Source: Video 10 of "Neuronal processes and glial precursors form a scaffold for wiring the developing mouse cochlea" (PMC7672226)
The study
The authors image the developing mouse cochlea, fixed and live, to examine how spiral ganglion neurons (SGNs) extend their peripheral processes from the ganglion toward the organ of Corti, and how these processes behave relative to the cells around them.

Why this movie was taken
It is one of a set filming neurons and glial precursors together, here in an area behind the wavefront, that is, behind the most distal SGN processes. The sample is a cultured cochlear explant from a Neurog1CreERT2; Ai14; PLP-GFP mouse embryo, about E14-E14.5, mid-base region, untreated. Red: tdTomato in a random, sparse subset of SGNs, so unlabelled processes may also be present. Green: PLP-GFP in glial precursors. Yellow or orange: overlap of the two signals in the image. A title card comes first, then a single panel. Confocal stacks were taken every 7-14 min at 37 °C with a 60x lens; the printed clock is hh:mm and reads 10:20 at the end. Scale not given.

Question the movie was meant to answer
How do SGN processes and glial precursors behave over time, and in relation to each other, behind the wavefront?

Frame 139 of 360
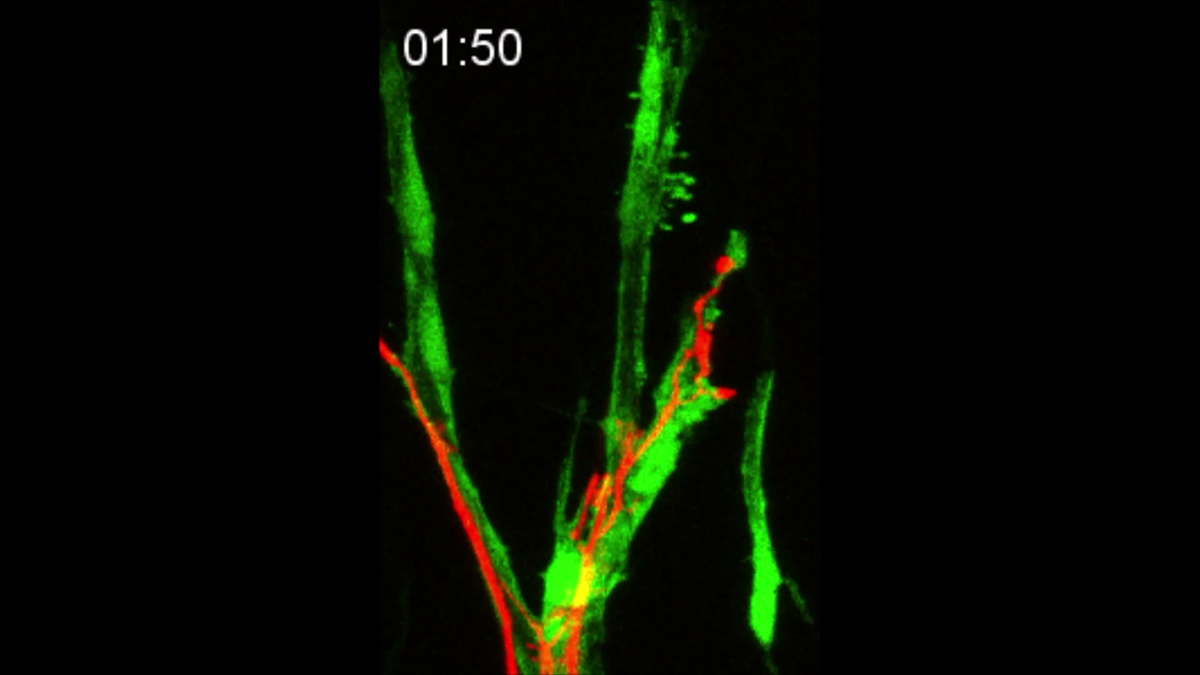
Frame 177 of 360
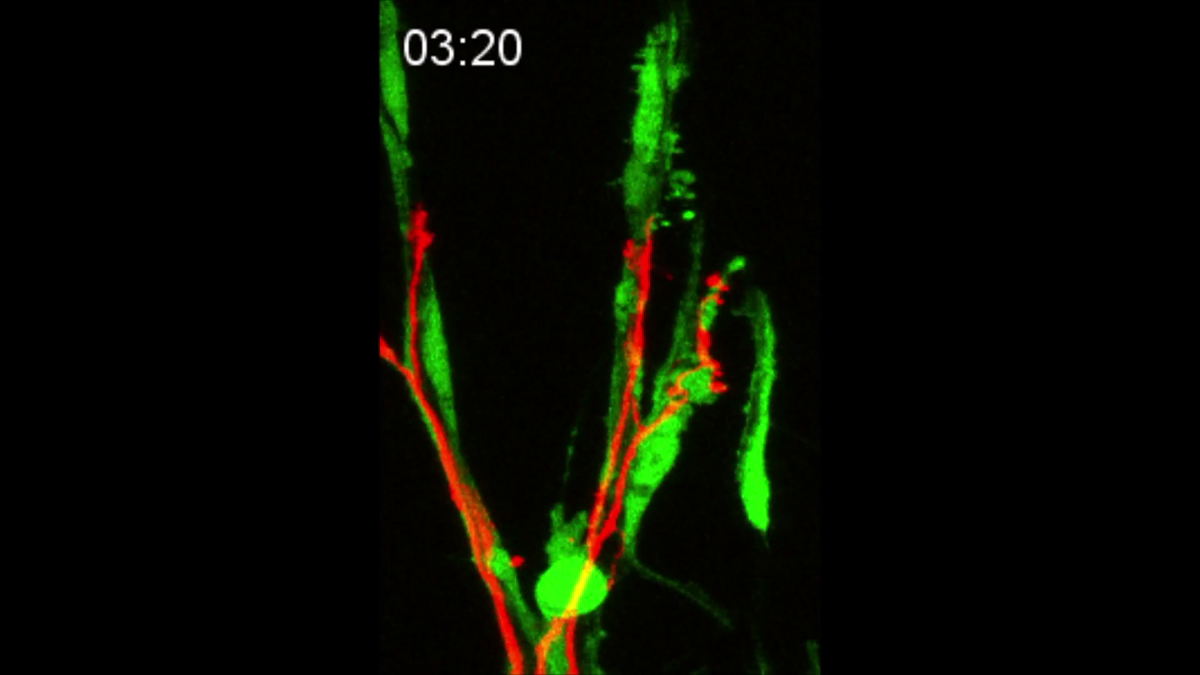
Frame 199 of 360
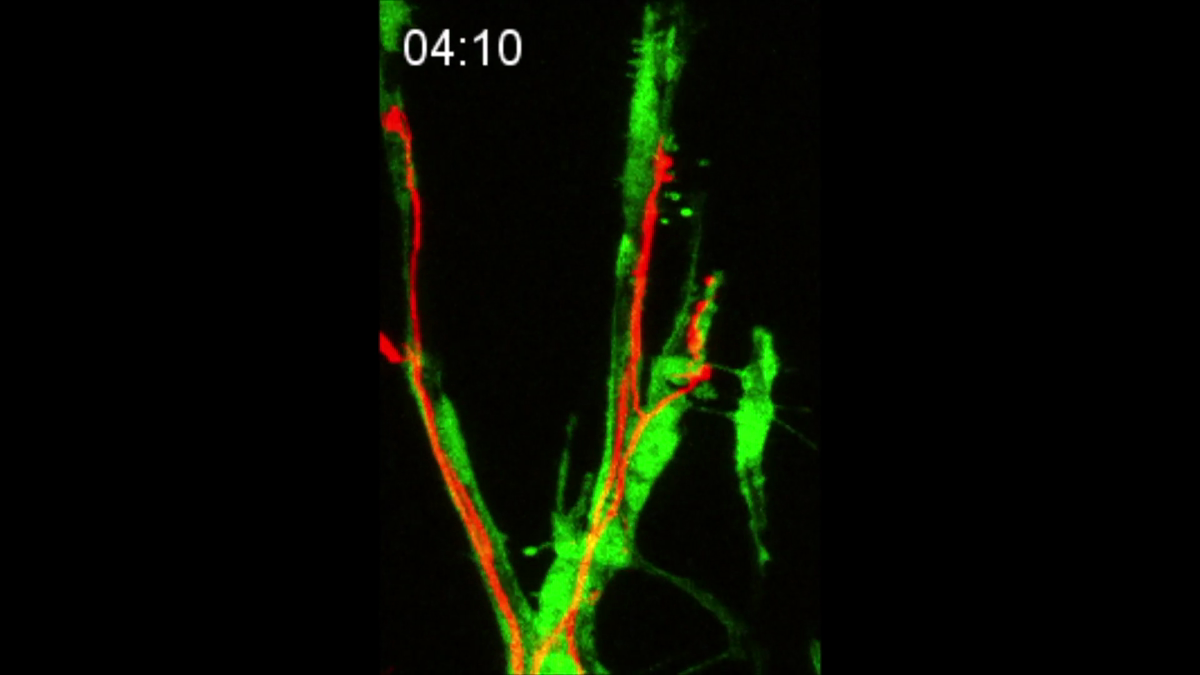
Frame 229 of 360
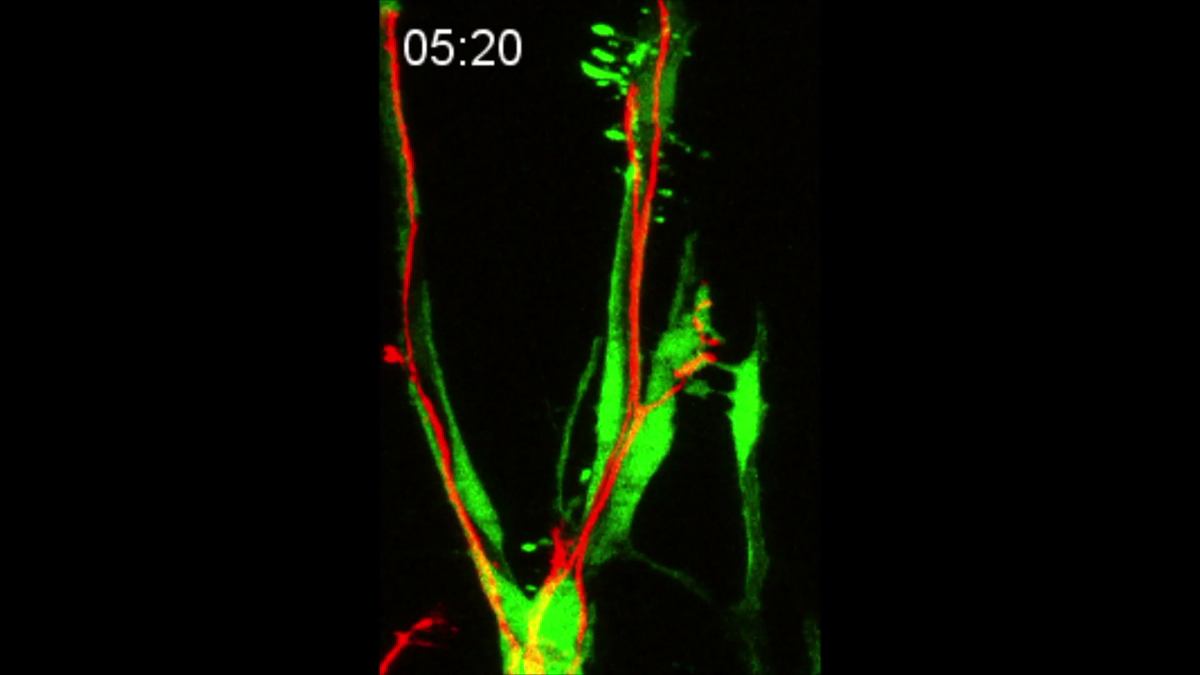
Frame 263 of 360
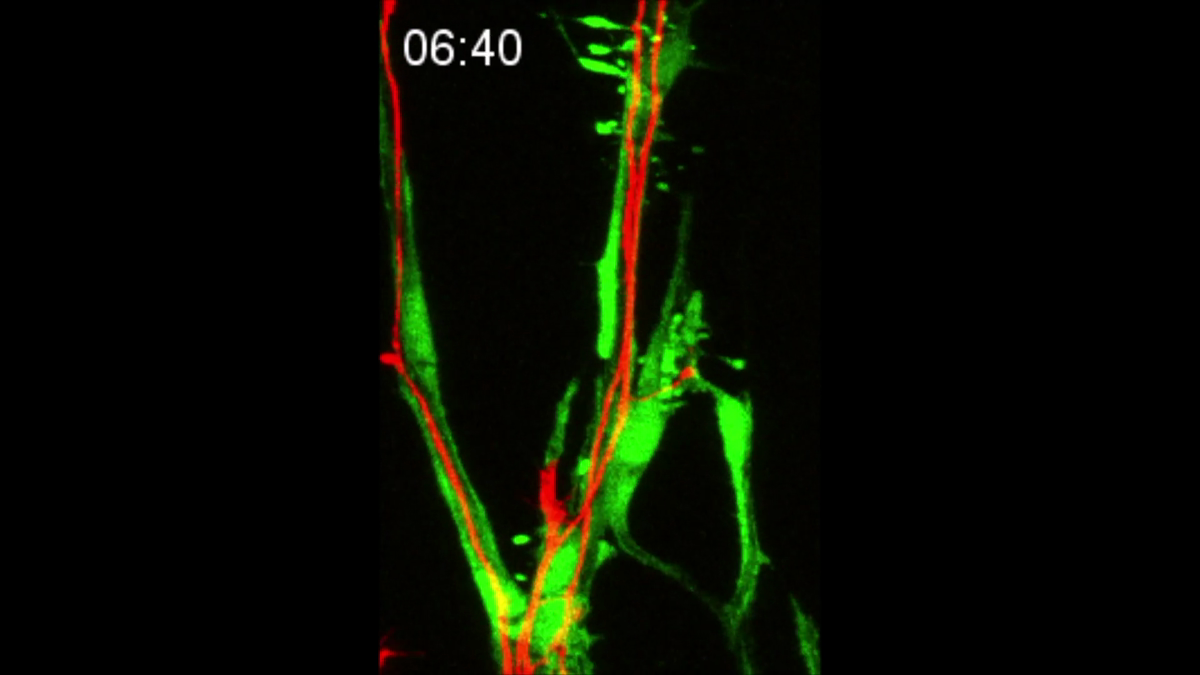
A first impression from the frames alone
Stationary, bulb-tipped PLP-GFP bodies that outlast the cell. Small bright bodies appear beside the central strand by 01:10. A larger cluster, elongated transverse to the strand, appears on its other side from about 04:40-05:10 and remains until 10:20 although the adjacent glial cell thins and moves. A similar body in the fork appears by about 04:00 and keeps its place for six hours while glia and neurites rearrange around it. They neither move with the cells nor quickly fade. They could be matrix-anchored retraction remnants, migrasome-like swellings, or contacts with unlabelled mesenchymal cells. Their shared transverse orientation suggests they attach to something off the tract.

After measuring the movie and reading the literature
Nerve-guiding glia leave bulbs that can vanish abruptly
In one movie of a cultured mouse inner ear, glial precursor cells grew short side protrusions whose bulb-shaped tips came to look separate from the cell; of eight such bodies followed, four disappeared within a single ten-minute step each while others lasted up to six hours.

What cannot be tested comes first: this is a projected, saturated display of one explant, so sealing, anchoring, marker identity and stress as a trigger all stay open, and 0 of 4 other PLP-GFP movies opened repeats the event.

Within this movie glial precursors do leave small bright bodies beside the tract. I followed eight: two in the fork, three right of the central strand, three left of it. In two the whole sequence is clear. On the right, a side protrusion swells at its tip by 01:00, its thin neck is visible for three time points, and then only an oval remains. In the fork, an edge spike becomes a tethered bulb at about 04:00 and a free oval by 04:20. The left bodies are absent at 04:30 and present at 04:40, so their birth was missed.

The first reader's outline holds, with corrections. The bodies start as outgrowths: at both sites measured the cell edge barely moved while green signal jumped 6.5 um (left) and 4.5 um (right) outward. Against this, right-hand protrusions had reached nearly as far at the start, leaving a net gain of 2.7 um. The bodies keep place only relative to tissue, sharing a shift of about 2 um. They are not uniformly transverse: some fitted axes lie at 54-62 degrees and one is longitudinal.

Nor do all outlast the cell. Four of eight disappear in one 10-minute step each, losing 88-95% of local signal. Three show no steady decline first; the fourth, the lower fork body, had been dimming as glia and neurites closed on it. For the three right-hand bodies, neighbours stay visible when each is lost, so a focus shift of the field is unlikely. Three are clear at the end, and the upper left one blurs at the last time point. The main fork body lasts about six hours and appears to fuse once with a second bulb.

The reporter follows PLP promoter activity, so soluble GFP held for hours would suggest a closed sac, and sudden loss would suggest rupture or engulfment. Both are inference. A thread joining the outer ends of two left bodies hints at something unlabelled off the tract, no more.

The paper prints these bodies in Fig. 5f without comment in the text I read; its fixed-tissue Fig. 1 was not opened. Cultured neural crest cells deposit smaller migrasomes and filopodial tips can be shed. What is left as new is a timed case in cochlear glial precursors, from one field.

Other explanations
1. Culture, light or injury stress as the trigger: 0.35, compatible with the main explanation. For: sudden multi-bulb burst, 1 of 5 movies. Against: parent glia keep moving and neurites keep growing past. No control movie exists to test it.
2. Classic migrasomes or retraction fibres: 0.25. For: micrometre bulbs on thin tethers and branching threads. Against: bodies arise outward of a still edge at both measured sites. No marker.
3. Bodies still joined to glia out of plane: 0.2. Against: isolated losses with neighbours unchanged. Not excluded for bodies that persist.
4. Pulling or anchoring by unlabelled mesenchyme: 0.25. For: a thread joining outer ends of two left bodies off the tract from about 05:40. Against: orientations are not uniform. Not testable here.
5. Debris: 0.07. Against: 2 of 8 births are seen clearly.
6. Imaging artefact: 0.02.
Fate of the lost bodies is untested: rupture 0.4, engulfment or covering by another cell 0.4 (a faint PLP-GFP process lay beside one right body just before loss, and glia and neurites closed on the lower fork body), out of focus or other 0.2.

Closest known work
Nearest opened: PMC9270958 (targeted passages). Cultured chick cranial neural crest cells leave branching retraction fibres with 0.3-2 um puncta (mean 0.92 um) carrying migrasome markers; a nearby cell takes one up. Same: neural-crest lineage, ball-on-stick bodies, deposition, possible uptake. Left as new: mouse cochlear glial precursors in an explant, 2-3 um or larger bodies, seen growing outward before they separate, and timed abrupt losses.
PMC11081009 (opened, targeted passages): filopodia can carry migrasome-like tip vesicles that are hard to tell from retraction-fibre ones; cites shed filopodia in glioblastoma and presumed migrasome rupture or leakage. Same form and possible fate; no cochlear glia.
PMC10585809 (search result only): vesicles shed from macrophage filopodial tips.
PMC9950420 (search result only): two-stage migrasome formation on retraction fibres.
PMC7672226 (source, opened): shows the bodies in Fig. 5f without comment.

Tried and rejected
Pixel-aspect artefact for the elongation: rejected (red puncta width/height 1.0). Uniform transverse orientation: not supported (54, 56, 62, -1 degrees among fitted bodies; pooled green ratio 1.0); no test against each local strand was made. Whole-field focus change for the right losses: rejected, neighbours stay visible. Strict immobility: rejected, about 2 um shared shift. Simple remnant of a withdrawing edge: not supported at 2 of 2 sites. Constant brightness as evidence of stability: unusable, display saturates. Permanence of all bodies: rejected, 4 of 8 lost. Left-edge values after 04:40 are contaminated by the bodies and were not used. The first submitted draft gave a wrong window size; it is 19 x 15 px.

